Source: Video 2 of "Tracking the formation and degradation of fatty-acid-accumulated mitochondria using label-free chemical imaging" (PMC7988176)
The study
The authors use coherent anti-Stokes Raman scattering (CARS) and multiphoton autofluorescence to follow organelles and their chemistry in living MIAPaCa-2 cells, a human cancer line, at lowered and physiological temperature.

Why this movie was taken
It is part of the first description of living cells after hypothermia exposure (about 1 h at 24 °C, dish sealed, no added CO2). No dye is used. Grey level is the CARS signal at the CH2 vibration, so lipid-rich material is bright; lipid droplets appear as bright round dots. One panel, 97 frames, apparently denoised with CANDLE-J. Frames in this study typically took 2.2 s each; no clock or scale bar is visible in the frames supplied.

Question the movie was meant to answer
What shapes do the lipid-rich structures in cooled living cells have, and how do they behave over time?

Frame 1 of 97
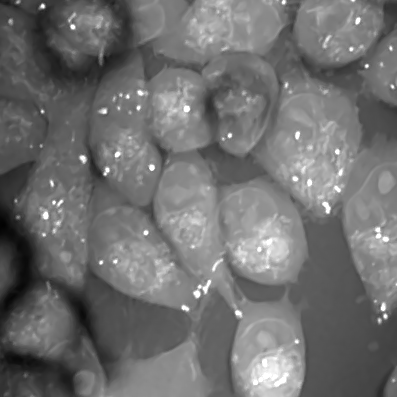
These are living pancreatic cancer cells after about an hour at 24 °C, and their own lipids supply the contrast: CH2-rich membranes and lipid droplets stand out from watery cytoplasm. Droplets store neutral fat within a phospholipid monolayer, exchange lipid with the ER and mitochondria, and in other cells jostle at random or are pulled along microtubules (PMC8067576). Cooling should slow motors and metabolism and stiffen membranes, so the movie asks what shapes the lipid-rich organelles keep and how much they still move.

For now the cells look intact, with continuous outlines and thin processes linking some neighbours. Several nuclei are smooth ovals with a faint rim and rounded bodies inside, probably protein-dense nucleoli, whose CH signal need not mean lipid. Beside the nucleus, many cells pack their organelles into a dense meshwork of short rods and curved threads, probably mitochondria with ER and Golgi membranes; CARS alone cannot separate them. Droplets stud this zone, but other bright bodies sit at tapered cell ends and along processes, and some are rods several times longer than wide. They could be rows of droplets or mitochondria loaded with lipid; the authors' captions for magnified clips speak of fatty-acid-accumulated mitochondria, an identity this one channel cannot confirm. Lipid load varies between cells. Whether the cold caused any of this, or has slowed traffic, a single frame without a warm control cannot tell.

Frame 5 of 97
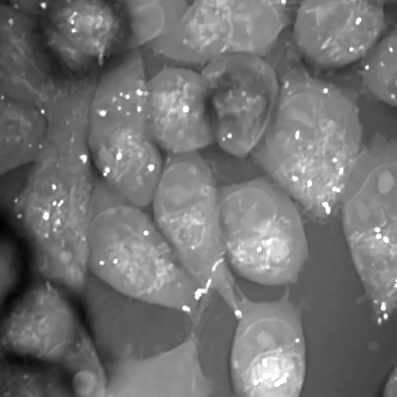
The lipid droplets keep moving within cells that stay in place, so a cooled cytoplasm is still fluid enough, and probably still supplied with ATP, to rearrange its organelles within roughly nine seconds. In the processes where several cells meet, separate bright bodies close their gaps to form a nearly continuous, kinked chain. This favours clustered or aligned droplets over one fixed rod; true coalescence should round them into a larger sphere, which does not happen here, and depth or overlap could also hide the gaps.

In the large droplet-rich cell, one droplet shifts along the meshwork and another brightens at the far side of the nucleus, probably by rising into the focal plane. Neighbouring droplets barely move, so the motion is local rather than whole-cell drift. The perinuclear threads also bend and regroup. Microtubule motors, organelle tethers or thermal jostling could all contribute; such short paths cannot separate them.

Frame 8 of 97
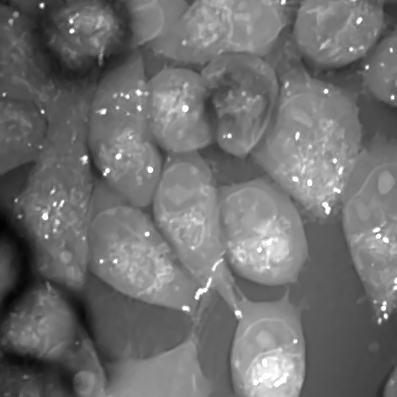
Over roughly seven seconds, most lipid droplets stay caged. They shift by about their own diameter or less and keep their neighbours, as in the scattered group at one end of the elongated cell, where no droplet makes a long, directed run. Crowding by the organelle meshwork, or contacts with ER and mitochondria, would probably hold them this way, while thermal motion and brief motor pulls jostle them.

In the droplet-rich cell beside it, one droplet dims and becomes a thin streak, probably by leaving focus or moving during the scan rather than by losing lipid.

The bright chain where the cell processes meet keeps its length and place, but its thicker, kinked end smooths into a narrower band. Its parts stay linked without rounding up, so full coalescence still looks unlikely. Its growing continuity weakens my earlier preference for separate droplets; a flexible lipid-rich rod, or droplets held end to end, fits as well.

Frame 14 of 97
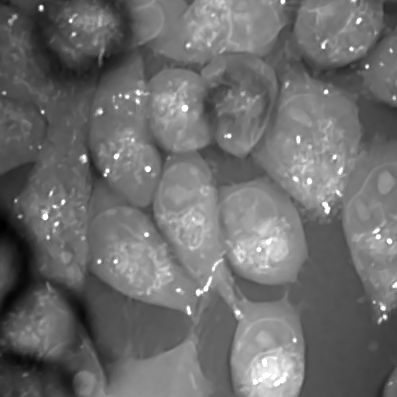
Most lipid-rich bodies keep turning and flexing in place over about 13 s, but one now travels. Where the processes meet, the chain's lower end probably sheds a bead within one frame, and over the next three frames (about 7 s) that bead runs about three of its own diameters into the tip of the neighbouring cell, toward a fainter body ahead of it. A motor pull along a microtubule would explain so direct a path, although recoil after release from the chain could too. The rest of the chain stays put and narrows, so its continuity is reversible and at least its end consists of separable bodies. A two-lobed body at the same cell tip makes about a quarter turn as one unit.

In the large droplet-rich cell, the short bright body beside the nucleus tilts within one or two frames, then swings back past upright and stays elongated. It is probably two docked droplets or a small rod held by a tether.

In the narrow cell above the chain, a small ring with a darker centre sharpens beside the nucleus. It could be a vesicle or curled mitochondrion coming into focus.

The neighbour with CH2-poor, watery regions gradually rounds out a lobe at its edge, perhaps a bleb or a membrane reshaping around fluid. This cell may be stressed, though one movie cannot blame the cold.

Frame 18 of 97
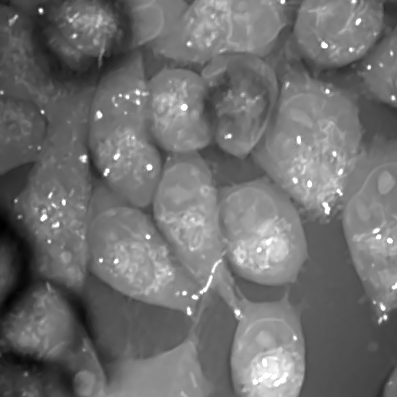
The bead that ran into the neighbouring cell's tip reverses. It goes on briefly, pauses, then over the last two steps returns about two diameters toward the chain, leaving a fainter body behind where it had stopped. A pair separating, opposing motors taking turns or recoil of a tether would all fit. Meanwhile the chain straightens its kink into a smooth, curved thread, and its lowest piece comes away in the last frame. This bending with a detaching end suits separable bodies strung along a process, though a deformable tubule that fragments also fits. Most other bodies stay caged over these roughly nine seconds.

In a rounded cell at the edge of the group, a slender rod that had begun to bend curls up within about two steps into one compact, brighter spot. A rod turning end-on, or coiling, explains this better than two droplets fusing, because its lipid signal is gathered into a smaller outline. In the elongated cell, a droplet and its small neighbour now form one short rod, while the scattered group keeps its pattern.

The ring in the narrow cell persists, so it is a lasting structure. The watery cell's lobe flattens slightly, weakening my suggestion of a growing bleb.

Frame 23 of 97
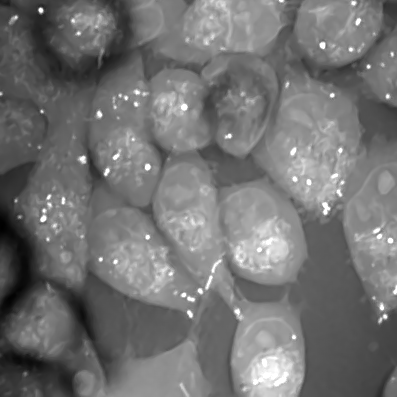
The lipid-rich bodies make more short, uneven runs, again showing that caging is leaky. In the large droplet-rich cell, the elongated body beside the nucleus holds still for about two frames, tilts and slides one to two body lengths into the meshwork over the next two, then stops. A droplet near the far edge of this cell jumps early and then rests, while another creeps outward. This stop-and-go pattern fits brief motor pulls or sudden release from a tether, although meshwork movement could carry them too. Its neighbours barely shift, so whole-cell drift is unlikely.

Where the processes meet, the smooth thread breaks up. One more bead separates from its lower end, leaving a clear gap, and what remains are two slender rods of similar length, each about four droplet diameters long, lying end to end with a fine break between them. Further beads line up in the neighbouring cell's tip. The thread was therefore several bodies in a row, but the rods keep a uniform width and need not be rows of droplets; lipid-loaded mitochondria would fit their shape.

In the narrow cell, the perinuclear loops rearrange and the ring blurs, probably by tilting or changing depth.

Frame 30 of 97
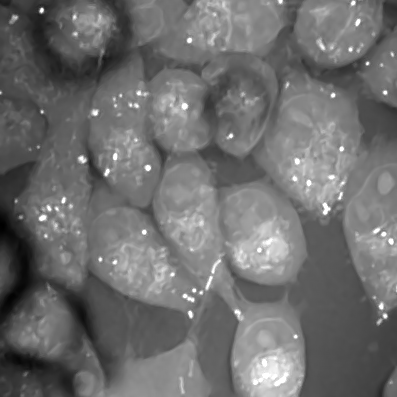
The lipid droplets swap near neighbours while each cell's overall pattern holds, which supports leaky caging over about 15 s. In the elongated cell's scattered group, one droplet sits still, then slips about two diameters within a frame or two and stops beside another. The two remain distinct, so they probably dock or simply lie close together without fusing. The larger droplet in this cell holds still for most of the interval, then shifts outward by less than its diameter in one late step, while the rod-like body beside the meshwork swings upright without lengthening. Nearby droplets thus move at different moments, which suits local motor pulls or tether release better than bulk flow.

In the rounded cell at the group's edge, the compact spot opens again into a rod close to its original length, with a second piece beside it. The change was reversible, so it was a rod turning or coiling and not droplet fusion.

At the cell junction, the two rods hold while the beads beyond them bunch in the neighbouring cell's tip. In the spread cell below, a second slender rod slides in from the edge of view and the first moves toward the cell's tip, both keeping their length. Whole rods can thus be carried along in the cooled cytoplasm.

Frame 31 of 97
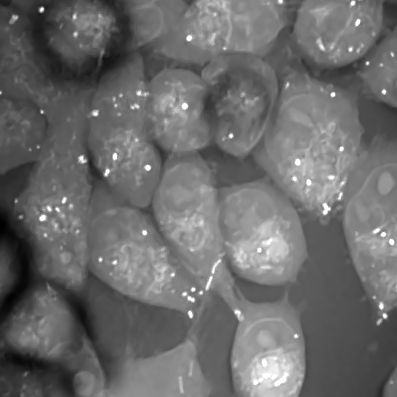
Over this single step of about two seconds, the lipid droplets mostly jiggle within their cages, and the organelle meshwork and cell outlines hold still. In the elongated cell's scattered group, the droplet that recently slipped beside its neighbour edges closer and now touches it, while the droplets around them keep their spacing. The pair still shows two peaks, so it has docked or overlaps in depth rather than rounded into one larger droplet. A shared membrane contact or crowding could hold them together, but one step cannot tell which.

In the watery cell, the opposite happens: a small, dim body stands slightly apart from the bright droplet it adjoined, probably through loose contact or a slight turn. The rod and beads at the cell junction, and the two slender rods in the spread cell, shift only slightly and keep their shapes. Close contact here therefore does not visibly lead to fusion.

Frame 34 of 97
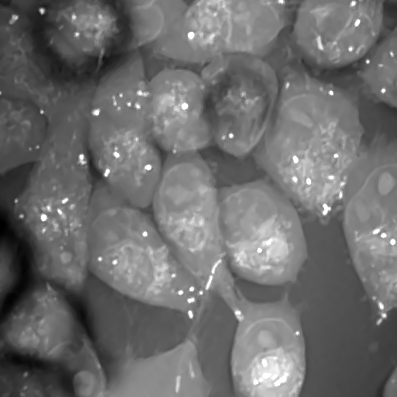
The lipid droplets' close contacts prove reversible. In the elongated cell's scattered group, the touching pair stays together for one more step, then parts by over a diameter within about two seconds and stays apart as two round bodies. This supports docking or overlap over fusion, since merged droplets rarely split again. A brief motor pull, or release from a weak membrane contact, probably separated them.

Nearby, the upright rod-like body beside the meshwork becomes a compact, tilted spot with a small body above it, which suits a turning cluster better than one fixed rod. At the tip of the neighbour by the cell junction, a bead slips about a diameter back into the cell, loosening the bunch. In the large droplet-rich cell, one droplet runs inward about two diameters over all three steps and is still moving at the end, while its neighbours hold. Such a straight, sustained shift is better explained by a motor pull than by jostling, though a moving tether could carry it.

In the spread cell, a slender rod swings its tilt while keeping its length and staying straight, so it behaves more stiffly than the bead chains. It may be a genuinely elongated structure, though its identity remains open.

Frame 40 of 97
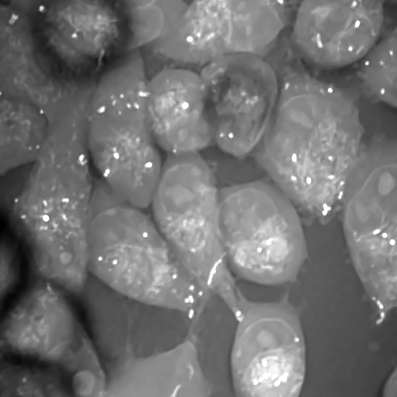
The two rods at the cell junction come together. Their gap closes at about seven seconds, and the joined thread then begins to shorten and thicken, as if one rod were sliding alongside the other. Neither shortened while they were apart, so overlap is likelier than contraction; whether the two also fused cannot be told. In the neighbour's tip, the bead that slipped back rejoins the cluster late in the interval.

The slender lipid-rich bodies in the spread cell prove flexible: one bends while tilting and the other curls, so I withdraw my suggestion that they behave stiffly. A thin tubule such as a lipid-loaded mitochondrion, or a tightly linked row of droplets, would fit either shape.

In the elongated cell, the large droplet that had shifted toward the edge reverses, edging inward with a larger shift in the last step. Its scattered neighbours mostly hold their pattern, so a local pull is likelier than bulk flow. This would suit motors of opposite polarity taking turns, or a meshwork recoiling; the path is too short to choose. In the watery cell, the small dim body now sits apart from its partner as a second bright, round droplet, partly by rising into focus.

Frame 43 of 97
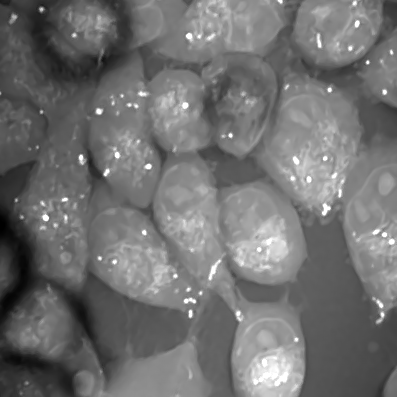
The lipid-rich bodies keep turning, hopping and regrouping over these roughly seven seconds, so cooling has not frozen the cytoplasm. In the large droplet-rich cell, the elongated body beside the nucleus tilts within the first step and then holds. A small droplet across the meshwork moves inward, mostly in the first two steps, then nearly stops, while the round droplet between them stays put. Such brief, uncoordinated moves again suit local motor pulls or tether release better than bulk flow.

At the cell junction, the joined rods shorten by a further fifth and thicken while their total lipid signal hardly changes, which supports two rods sliding side by side over loss of lipid. In the neighbour's tip, beads rearrange from a compact bunch into a short side-by-side row, remaining distinct and so probably docked rather than fused. In the watery cell, the small droplet dims and edges back toward its partner, probably sinking from focus again.

In the spread cell, one slender body swings flat and slides out at the edge of view, while the curled one straightens partly. Its apparent length depends partly on tilt and curl, which leaves its identity open.

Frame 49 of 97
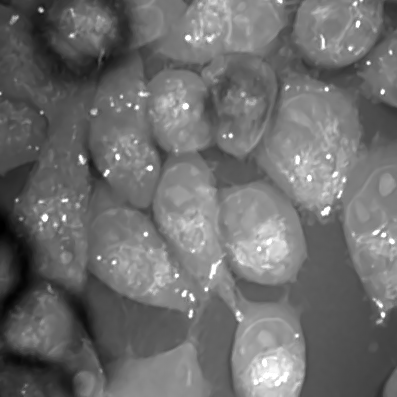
The cooled cells still move lipid droplets in brief hops, and their depth changes as well. In the elongated cell, the large droplet near the edge sits still for two steps, jumps about one diameter outward within a single step, then dims while staying close to its new position. It had been edging inward, so its direction has reversed again. The hop fits a short motor pull or tether release, and the dimming is probably movement out of focus, since a store this size is unlikely to be consumed in seconds. Nearby scattered droplets largely keep their pattern.

In the watery cell, the small droplet instead brightens beside its steady partner without merging, supporting the earlier focal reading.

At the cell junction, the neighbour's beads change from a row into a slanted chain, mostly late in the interval, while a separate bead shifts toward the rod's lower end. This again favours loosely linked bodies. The narrow cell's meshwork now resolves a loop, possibly the ring seen earlier or newly curled threads.

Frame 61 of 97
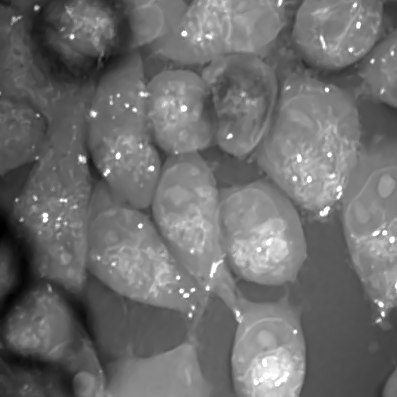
Two lipid droplets make directed runs, so transport over more than jostling distances is still possible in the cooled cytoplasm. In the cell whose tip holds the junction beads, a droplet beside the nucleus stays put for roughly nine seconds, slides about two diameters away from the meshwork over the next 13–15 s, then slows. In the large droplet-rich cell, a droplet at the far edge waits for most of the interval, then covers more than two diameters along the margin within about seven seconds and stops against a short rod. Their steady courses suit motor-driven runs better than random jostling, though a shifting tether could also carry them. In the junction-bead cell's tip, the slanted chain opens early into separate beads, confirming that these are individual bodies.

In the spread cell at the group's left, the brightest droplet gradually becomes two-lobed, while an elongated neighbour resolves into several small spots. Docked droplets turning or separating explain this better than fission.

In the elongated cell, the large dimmed droplet soon regains its brightness, supporting loss of focus over lipid consumption. The watery cell's small droplet stops being distinct from its partner; overlap or focus, rather than fusion, remains likelier given its earlier reappearance.

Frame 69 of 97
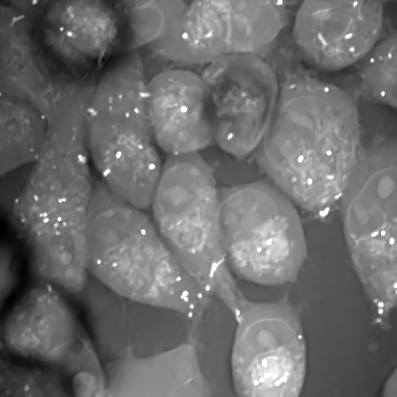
The cooled cells still transport lipid bodies in several directions, each on its own schedule. In the rounded cell at the group's edge, a bright body that has stayed in place since the start stretches, turns and slides about two of its own lengths within three steps, about seven seconds. So long a rest before so quick a run suits release from a tether followed by a motor pull. In the junction-bead cell, the droplet that made the slower run rests beside the nucleus for about 11 s, then moves back toward the meshwork by a diameter or more over the last few frames. In the lowest cell at the junction, a nuclear-side droplet creeps more than a diameter toward the cell edge early and then pauses. Whole-cell drift would not produce all these paths.

In the junction-bead cell's tip, one bead leaves a trio within about four seconds and stops near the bead below the rod, while those left behind pack together and turn. In the left spread cell, the two-lobed body tilts and its lobes look more distinct, supporting docked droplets over a fused one. In the droplet-rich cell, the droplet that ran to the short rod lies against it, then is no longer distinct; it may have slid behind the rod or left focus, and no larger round body forms.

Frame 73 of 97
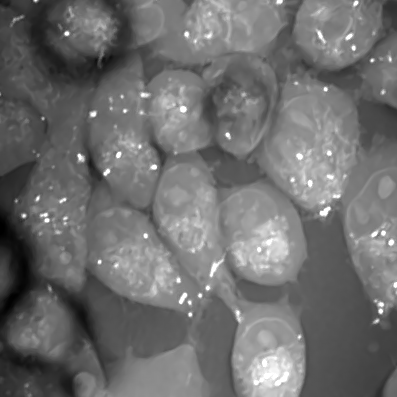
Many lipid bodies turn in place over these roughly nine seconds, and the turning shows that some are loosely joined groups. In the watery cell, the bright body swings steadily from one tilt through upright to the opposite tilt, keeping a smaller lobe at its lower end. The small droplet thus probably remains docked to its partner, rather than fused, and the pair turns as a unit. Thermal jostling or a pull at one contact could do this without transport along a track.

One droplet of the elongated cell's scattered group does travel: it moves more than a diameter toward the cell's border with its round neighbour, mostly in the last step, while the rest of the group holds. In the junction-bead cell, the droplet near the nucleus continues toward the meshwork by about a diameter, mostly early, then slows. This extends its reversal without separating motor traffic from recoil.

In the large droplet-rich cell, the body beside the nucleus keeps its tilt, then shortens late, probably turning end-on. A faint droplet across the meshwork brightens step by step where it lies, so it probably rises into focus; new fat storage would hardly be this fast. The junction-bead cell's tip pair re-tilts while the rod beyond holds.

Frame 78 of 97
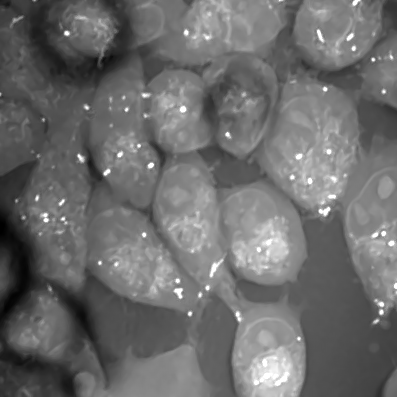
The elongated cell's large edge droplet makes another sudden, short run after resting for about 6–7 s. Over the last two steps it moves outward by more than a diameter, faster in the second step, and dims and looks smaller. A pull by a motor or release from a tether fits this wait-and-go motion; the dimming more likely reflects a change of depth than lipid loss. At the opposite side of this cell, the scattered-group droplet that had set off completes another diameter to the border with the round neighbour and stops there, while the others hold their pattern, so the cell itself has not drifted. The large droplet's run takes it past this cell's apparent margin and over the adjoining process, so my assignment may be wrong: it could lie in that neighbour or in a thin overlapping edge.

In the junction-bead cell, the pair in the tip shifts inward and a nearby bead appears to join it, mostly in the last few frames. The resulting cluster stays lobed, again favouring docking over fusion. The rod and beads beyond it hardly move, and the watery cell's docked pair also pauses.

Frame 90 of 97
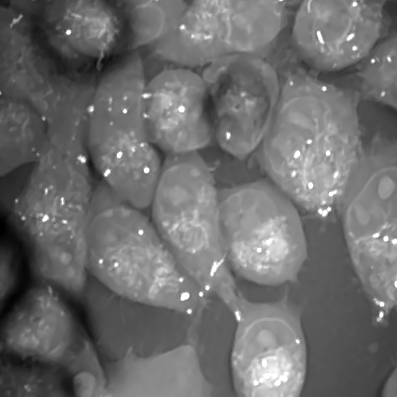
The lipid bodies draw together in several cells, which makes docking, stacking and fusion harder to tell apart. In the junction-bead cell's tip, the lobed cluster keeps its separate beads for most of these 26 s, then packs within about four to six seconds into a more compact body nearer the tip. Its length falls by about a fifth, but its area and lipid signal hardly change, so no lipid has been gained or lost. It keeps slight corners, so beads packed side by side or stacked in depth remain likelier than full fusion, though partial merging is possible.

In the left spread cell, two neighbouring bright spots join within the first nine seconds and stay together. In the elongated cell, a two-lobed body near the meshwork rounds up while shifting about a diameter; a pair turned end-on or a merged droplet would both fit. In the large droplet-rich cell, a new bright spot appears late beside the nucleus and stays, probably by rising into focus.

The large droplet that ran outward creeps back about a diameter toward the elongated cell's margin over some 11–13 s, then stops. This slower return suits tether recoil or an opposing motor, and leaves its host cell uncertain. Cell outlines hold, so the traffic is intracellular.

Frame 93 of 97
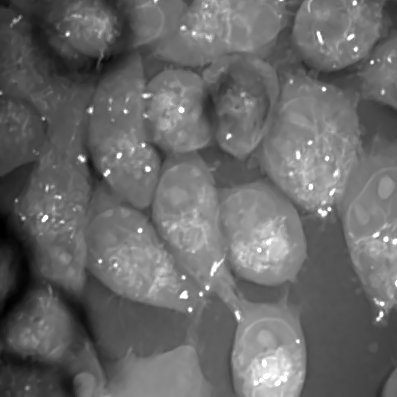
The packed beads in the junction-bead cell's tip open up again, so the cell had probably stacked or turned these droplets without merging them. The body stays compact for about one step, then over the next two becomes a three-lobed triangle. This makes the partial merging I allowed last time unlikely, since fused droplets should round up and rarely split. Rotation of a docked group, driven by thermal jostling or a pull on one member, would be enough.

In the large droplet-rich cell, the elongated body beside the nucleus turns from tilted to upright, mostly in the middle step. A droplet just below it fades over the last two steps without moving far, probably sinking from focus, and the threads around the nucleus rearrange. The watery cell's docked pair tilts in the last step and keeps its small lobe. The elongated cell's scattered group and the junction rod barely change, so these movements are local to each cell.

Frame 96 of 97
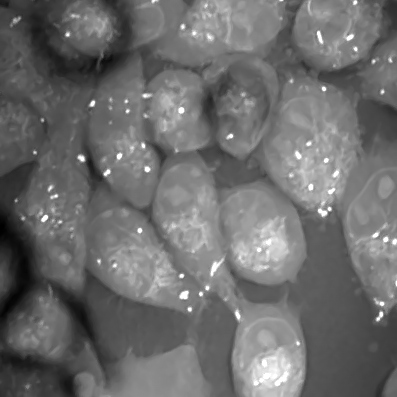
The cooled cells keep making small, independent droplet moves to the end of this record, over about seven seconds here. At the elongated cell's margin, beside its scattered group, a droplet holds still for one step, then slides roughly one diameter along the edge over the next two. A short motor pull or tether release would fit this wait-and-go motion, since the scattered droplets keep their spacing. One of them sharpens early from a faint streak into a round spot, probably by entering focus or by moving less during the scan.

In the left spread cell, two elongated bodies approach each other step by step, and the upper one tilts, but a gap remains, so proximity again has not led to fusion. The triangle in the junction-bead cell's tip becomes more compact and less clearly three-lobed, as a docked group turning or stacking would. In the large droplet-rich cell, the body beside the nucleus tilts over again, confirming that it pivots in place.

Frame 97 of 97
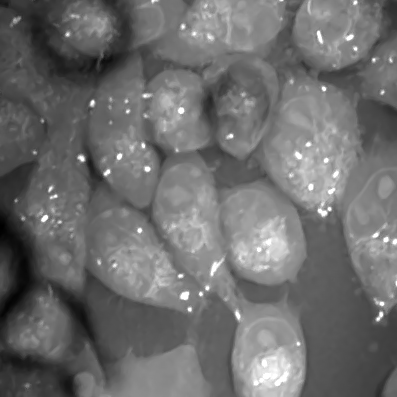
The lipid droplets rest over this last step of about two seconds. In the large droplet-rich cell, the body beside the nucleus keeps its tilt and the surrounding droplets keep their spacing. The elongated cell's scattered group and the junction rod also hold. The junction-bead cell's tip cluster stays compact, with only slight shifts that do not exceed the usual jitter. Such a pause fits the stop-and-go motion seen throughout, so it need not mean that transport is failing.

Across the record, these cooled cells show round droplets, docked pairs and beads, slender flexible rods of similar length in several cells, and a perinuclear meshwork of threads and loops. Most bodies stay caged, with occasional hops, reversals and several runs of two to three diameters, which suggests that motors still work, although tethers or meshwork recoil could contribute. Several contacts reopened, so docking looks commoner than fusion; the two junction rods, once overlapped, did not part again. The authors' captions speak of mitochondria filled with fatty acid, which the rods' size, flexibility and uniform width would suit. Without a warm control or chemical labels, this movie alone cannot confirm that or show whether cold slowed the traffic.

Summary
These cancer cells hold lipid in droplets and rod-like bodies that sit within a crowded meshwork of membranes and probably mitochondria. Over about 3.5 min (97 frames at roughly 2.2 s) after cooling, cell bodies stay in place while the lipid bodies jostle, dock, part and sometimes travel. Most stay caged near their neighbours, as droplets in well-fed cells can be (PMC10582609). Several make runs of two to three diameters: a bead shed from the junction chain at about 22–31 s, which then turns back; a droplet at about 115–130 s, which reverses at about 145–155 s; an edge droplet at about 125–132 s; and a long-resting body in a rounded cell at about 143–152 s. This suits motors still working, although recoil of tethers or the meshwork could contribute. At the cell junction, an early thread breaks by about 50 s into two rods and several beads. The rods then meet and overlap at about 80–100 s and stay together, while the beads regroup repeatedly. A tip cluster packs by about 191 s without changing its lipid signal and shows lobes again by about 202 s, so that packing was not lasting fusion. Dimming and reappearance mostly suit changes of focus. Without a warm control, the effect of cold is unknown.

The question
Partly answered. The lipid-rich structures include round droplets, docked pairs, beads, slender rods, and perinuclear threads and loops (frames 1, 23, 43). They jiggle, pivot and hop, with several longer runs (frames 11–15, 31–36, 53–61, 66–70) and reversals (16–18, 66–71, 78–83). Many contacts reopen (31–34, 90–93), so docking looks commoner than fusion. Some elongated bodies are clusters, but others are lasting rods: those at the junction, in the spread cell below and in a rounded cell at the group's edge are all about four droplet diameters long and uniformly thin, and they bend, curl and slide as units. The magnified clip of this same junction is apparently the one captioned as relocation of fatty-acid-accumulated mitochondria, so the authors read such bodies as lipid-filled mitochondria, not droplet rows. Their shape fits, but lipid contrast in one focal plane does not prove it. The movie does not show whether cooling caused these shapes or slowed movement.

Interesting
1. Rods can look like droplets. In the rounded cell, a slender rod (frames 1–13) bends, becomes a compact bright spot (16–25) and reopens to nearly its first length (27–97). Turning end-on or coiling explains this; droplet fusion does not. A related supplementary clip shows a rod shortening within a few frames into a brighter, compact body and staying compact, so some changes may last. Counting droplets from single frames could therefore miss rods. Confidence is high for the reversible shape change, low for its cause. Fast z-stacks with mitochondrial and neutral-lipid dyes during cooling and rewarming would test it.

2. Mobility differs between cells. Bright bodies in the compact perinuclear masses of two neighbouring cells keep much of their arrangement from frame 1 to 97, most clearly in the lower one, while lipid patterns elsewhere regroup. Tight anchoring or a stiffer organelle cluster could explain this. Confidence is moderate for the pattern, low for the cause. Tracking many cells with organelle markers and microtubule depolymerisation would help.

3. One cell keeps CH2-poor regions that change shape while its droplet pair persists. They may be fluid-filled vacuoles, from macropinocytosis or stress. Confidence is low. Dextran uptake, viability dyes and warm controls could distinguish these.

